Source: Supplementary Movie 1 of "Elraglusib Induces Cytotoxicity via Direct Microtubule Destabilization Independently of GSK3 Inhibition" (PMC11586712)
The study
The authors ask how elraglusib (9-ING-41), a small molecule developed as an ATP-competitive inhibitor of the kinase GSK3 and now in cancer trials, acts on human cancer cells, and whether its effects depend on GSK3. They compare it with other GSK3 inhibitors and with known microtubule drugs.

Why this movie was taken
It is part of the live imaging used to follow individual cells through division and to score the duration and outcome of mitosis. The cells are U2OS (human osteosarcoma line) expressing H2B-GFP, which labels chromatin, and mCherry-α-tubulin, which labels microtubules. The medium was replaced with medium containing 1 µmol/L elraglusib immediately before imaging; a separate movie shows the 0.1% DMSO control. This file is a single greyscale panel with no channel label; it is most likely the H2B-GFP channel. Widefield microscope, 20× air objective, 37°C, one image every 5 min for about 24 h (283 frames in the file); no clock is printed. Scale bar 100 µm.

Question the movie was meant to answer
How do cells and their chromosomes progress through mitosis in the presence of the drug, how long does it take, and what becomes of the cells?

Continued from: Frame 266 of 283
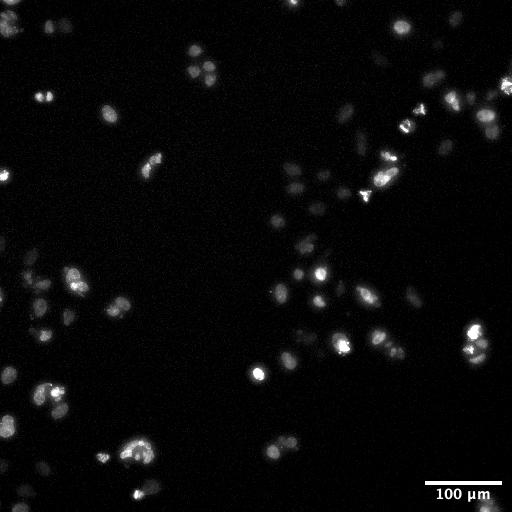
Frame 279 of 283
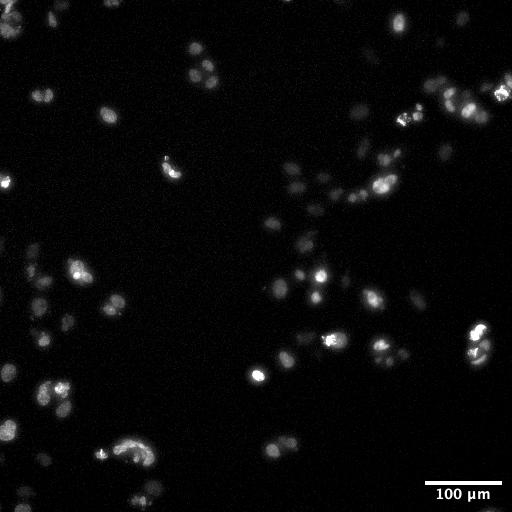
The checkpoint block gives way in three of the four arrested cells beside the upper-right group. The three-armed plate, condensed for about three hours, stretched into a bar and within about 10 min split into two masses, one broad and one compact, which dimmed into two small nuclei, one possibly lobed. Two poles may have shared the broad mass, or the plate may have resolved to two poles at the last moment, so the exit does not show the three-way segregation its shape suggested. The similar-looking cell above produced two unequal bodies, and the bar-like cell dimmed into a lobed nucleus and a smaller one, which favours faulty anaphase over the rotation considered earlier. Their rosette neighbour remains ragged and condensed.

By contrast, the upper-left pair decondensed into two similar nuclei about 16 µm apart, confirming bipolar exit after a long delay, although cytokinesis remains unseen.

Condensed chromatin also persists at the right edge and in the lower right-of-centre cell. No new entry is clear. The smooth central-lower body remains unchanged after about 23 h, making pyknosis its likeliest explanation.

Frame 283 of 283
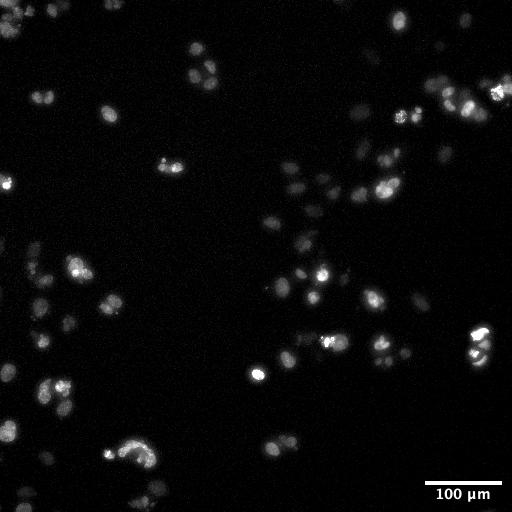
In these last 20 min mitotic exit is mostly settling into abnormal nuclei, with no clear new entry. The two small nuclei left by the three-armed plate drew together until they no longer resolve separately and now look like one lobed body. Both came from one mitosis, so they probably share an undivided cell; close packing is likelier than fusion. The unequal bodies of the cell above have rounded into two neighbouring nuclei. In the left-hand half, the elongated lobed nucleus with its small satellite only turned and straightened, without dimming or spreading much, so it is probably a misshapen interphase nucleus. At the top-left corner a nucleus already lobed persists while bright chromatin beside it fades.

The rosette beside the upper-right group and the large one at the right edge remain condensed, while the lower right-of-centre cell's chromatin, condensed for more than seven hours, has loosened into distinct bright clumps without dimming. Checkpoint signalling may still hold them, and their outcomes lie beyond the recording.

Overall, drug-treated cells enter mitosis but align chromosomes slowly, often wait for hours, and mostly finish multinucleated or lobed, with occasional bipolar anaphases. This suggests impaired spindle function, but cannot show whether GSK3 or microtubules is the target.

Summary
U2OS cells duplicate and then separate their chromosomes on a microtubule spindle, while checkpoint signalling from unattached kinetochores delays anaphase. Chromatin compaction, the only readout if this is the H2B-GFP channel, shows that entry into mitosis continued under elraglusib for most of the 23.5 h, often within 10–15 min per nucleus. Alignment and exit were the slow steps. By 2.5–4 h, arrested cells with ragged chromatin or plates with stranded chromosomes were accumulating. From about 5–6 h many left mitosis with their chromatin broken into several clumps, which decondensed into lobed nuclei or clusters of small ones, while other cells kept entering. Cells I could follow stayed condensed for about 3 to more than 8 h. Two-way separations at about 6.6, 9, 11, 14, 17, 19 and 22 h, some uneven, show that spindle function was impaired rather than abolished. A three-armed plate at about 21–22 h suggests that some spindles were multipolar, although its chromatin left in two masses. By the end, lobed and clustered nuclei were common.

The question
The movie answers this largely. Cells enter mitosis, align chromosomes poorly, stay condensed for hours, and mostly re-form multilobed or multiple nuclei. In the companion DMSO movie, 21 of 26 cells sampled visibly went from condensation to two separating masses in only 15–30 min; the others were slower, irregular or unclear. The number of separate nuclear bodies rose from about 60 to 140 there, but only from about 42 to 57 here, fragments included. The delay is therefore a drug effect, more than tenfold in many cells. Frames 31–51 show the arrest building, 57–72 and 148–182 the scattered exits, 108, 136, 234 and 262 late two-way separations, and 256–272 the three-armed case. Slippage or failed separation is plausible in a few cells. Death was never clearly established; one body, bright throughout, is probably pyknotic, and another, above the central group, stayed compact from early on to the end. Spindle shape, cytokinesis and the target, GSK3 or microtubules, cannot be judged from this channel.

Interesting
The cell already in metaphase when filming began left mitosis after about 80–90 min with apparently unequal segregation. The drug may act quickly on assembled spindles, without needing earlier interphase exposure. I am unsure, because this is one cell in a chromosomally unstable line. Adding drug or DMSO to metaphase cells while imaging tubulin every minute would test it.

A nucleus descended from the upper-right trio, which had scattered its chromatin at about 5 h, entered mitosis again at about 21 h. Cells with failed divisions can therefore re-enter, perhaps carrying extra centrosomes that promote multipolarity. Re-entry is fairly sure, but its link to multipolarity is a guess. Lineage tracking with a centrin marker would test it.

Separation did not always mean mitotic exit. One upper-central cell split its bar at about 17 h, after 7.4 h of arrest, yet both masses stayed compact for over two hours, whereas other separated pairs dimmed within 25–50 min. Early loss of sister cohesion, reported after extended metaphase arrest (PMC3149067), is one explanation; a distorted spindle is another. Two other plates that seemed to dissolve into a disc or star later re-formed a bar and then separated, so rotation or temporary misalignment fits those better. Three-dimensional imaging of kinetochores, tubulin and a cyclin B reporter would separate these.

